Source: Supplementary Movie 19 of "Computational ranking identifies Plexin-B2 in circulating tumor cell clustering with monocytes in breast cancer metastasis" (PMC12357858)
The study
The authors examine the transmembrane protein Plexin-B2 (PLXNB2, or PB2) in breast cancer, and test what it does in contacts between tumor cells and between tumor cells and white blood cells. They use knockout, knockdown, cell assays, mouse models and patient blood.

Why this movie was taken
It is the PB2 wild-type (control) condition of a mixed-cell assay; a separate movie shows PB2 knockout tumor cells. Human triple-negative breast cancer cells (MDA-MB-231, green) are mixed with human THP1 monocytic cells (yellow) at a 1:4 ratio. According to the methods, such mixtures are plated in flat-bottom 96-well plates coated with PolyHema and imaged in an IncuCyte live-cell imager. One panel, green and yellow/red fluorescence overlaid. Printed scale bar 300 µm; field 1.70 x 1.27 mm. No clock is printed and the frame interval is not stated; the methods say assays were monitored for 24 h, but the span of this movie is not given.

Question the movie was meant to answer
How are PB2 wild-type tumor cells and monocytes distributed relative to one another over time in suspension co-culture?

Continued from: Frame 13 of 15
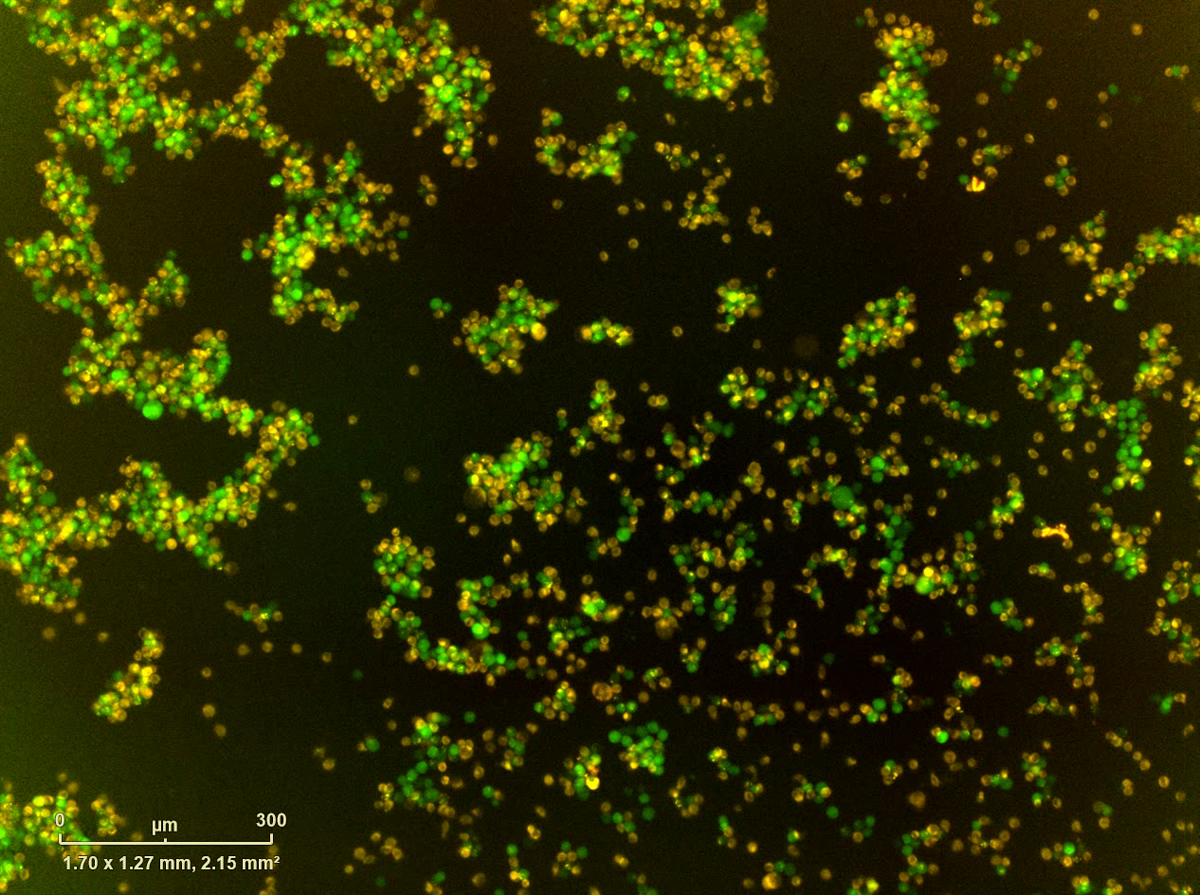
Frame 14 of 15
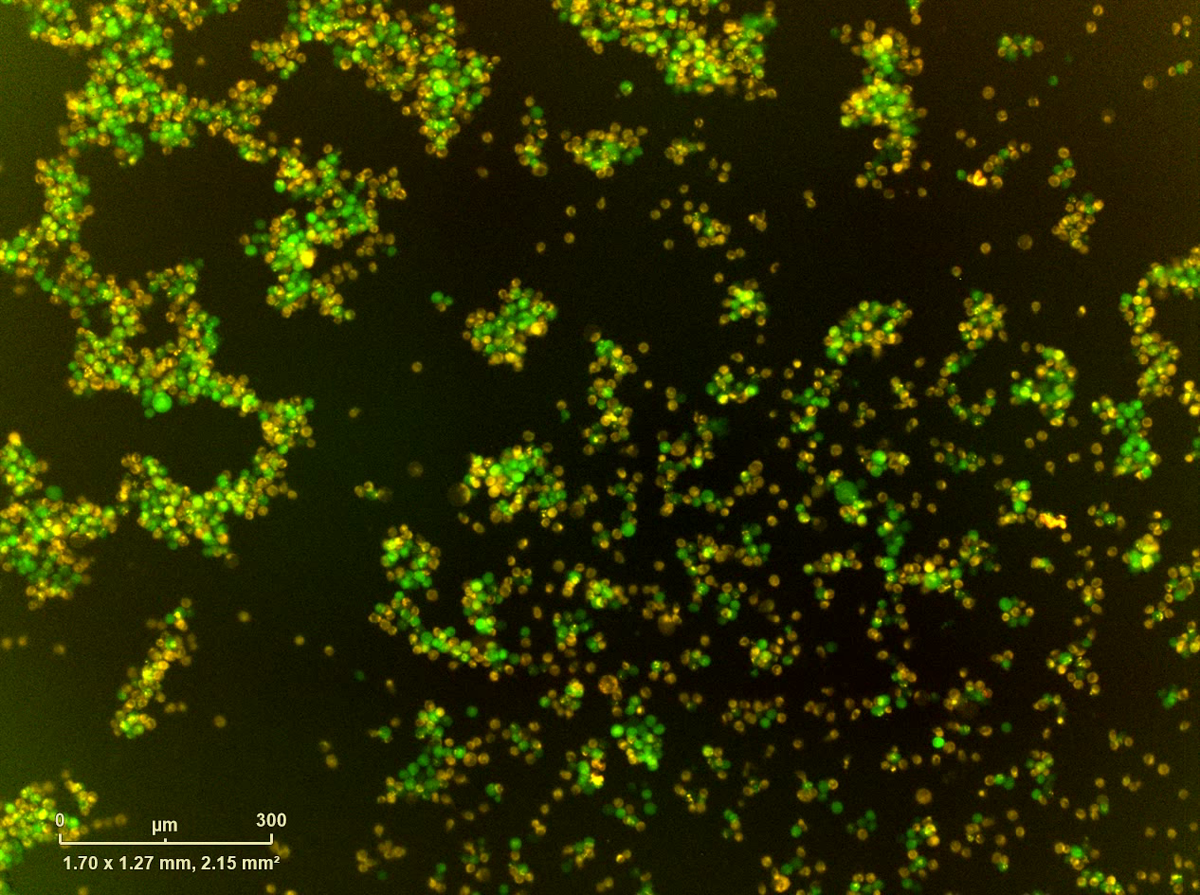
The mixed aggregates are exchanging partners: contacts form at one side of a cluster and fail at another. Near the right edge, a small mixed group joins the edge mass, and the monocyte-rich group beneath links it to the tumor-rich column. The column, meanwhile, loses its bridge to the cluster on its inner side, which rounds up. Above and to the left, a small group docks on the lower end of a tall aggregate as a curling tail. Another cluster rounds while its lower cells separate and join a strand into a loose arc.

The short chain docked in the upper middle has come apart again, so that union was transient. A larger link also fails: the monocyte-rich chain that joined the corner network to the big aggregate along the top parts, and its two ends draw back into small clumps, as cells still bound to each side would do. The chain's other arm still reaches the aggregate below, now through little more than touching cells. On the ringed island an arm closes a small loop, while the outer mass hangs on by a few cells. The isolated rod straightens and lengthens.

Adhesion strong enough to hold clusters but too weak to secure thin links would explain this, with crawling or drift supplying the pull. Both cell types remain intermixed, with no complete sorting.

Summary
On PolyHema, which denies cells a firm foothold, tumor cells and monocytes can build lasting structures mainly by binding one another. The frame interval is unknown, so times are frame numbers. At frame 1 both types are mostly single and about equally frequent. By frame 5 cell numbers have risen several-fold, mainly through arriving monocytes, probably by settling and drift, and loose islands have formed, several around large tumor cells. From frames 5 to 14 the total area covered by cells hardly changes, yet the share in clumps larger than about twenty cells rises from roughly one third to two thirds, so cells are regrouping rather than still arriving. Islands draw into clumps and strands (frames 7 to 9), then grow mainly by docking: clusters merge, shed pieces and rejoin, while thin bridges form and break (frames 9 to 14). The ringed island opens into a wide clearing and its outer mass ends on a tether of a few cells. Cells stay round and recognisable, so the aggregates behave as cohesive but fluid assemblies rather than compacted spheroids. Adhesion with cell motility or tension would explain this, though currents may supply some movement. The sparser region forms only small groups. The final frame repeats frame 14.

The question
Wild-type tumor cells and monocytes move from a dispersed mixture (frame 1), through loose patches (frame 5), into shared clusters and strands (frames 9 to 14). Tumor cells often adjoin one another and fill much of the cluster interiors, with monocytes interspersed and at margins; neither type sorts out completely. Many cells remain single or in small groups in the sparse region. The movie answers the distribution question clearly in qualitative terms, but only partly in detail: there is no stated time scale, and overlap in widefield images obscures true contacts. In the matched knockout movie under a tenth of the cell area is in such large clumps at the end, but that field also holds only about half the cell area, so sparser cells meet less often. At similar cell area, early wild-type cells (frame 2) were already more clumped than knockout cells later on. This fits a role for Plexin-B2, but one field per condition cannot prove it.

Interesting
1. Clusters separate and rejoin, and links often fail at narrow, sometimes monocyte-rich chains (frames 9 to 14). Monocyte contacts may be weaker, or thin links may simply carry more load. Breakage is fairly certain, its cause uncertain. Controlled shear and monocyte-only or tumor-only cultures would test this.

2. Some islands persist around unusually large tumor cells (frames 2 to 14), which could be polyploid cells acting as adhesive nuclei. Confidence is low: another large cell in the sparse region gathers few neighbours, and chance placement is possible. DNA staining, tracking and size-sorted cells would test this.

3. Mixing persists without complete sorting, yet tumor cells adjoin tumor cells about 1.3 to 1.8 times as often as locally shuffled identities predict (frames 2 to 9); the excess is weaker and less reliable later, when overlap hides cells. Tumor cells may prefer one another, or the early patches may simply have formed before most monocytes arrived. Confidence in the early excess is moderate, in its cause low. Adding the two types in reverse order, confocal imaging and pairwise adhesion measurements would distinguish these.

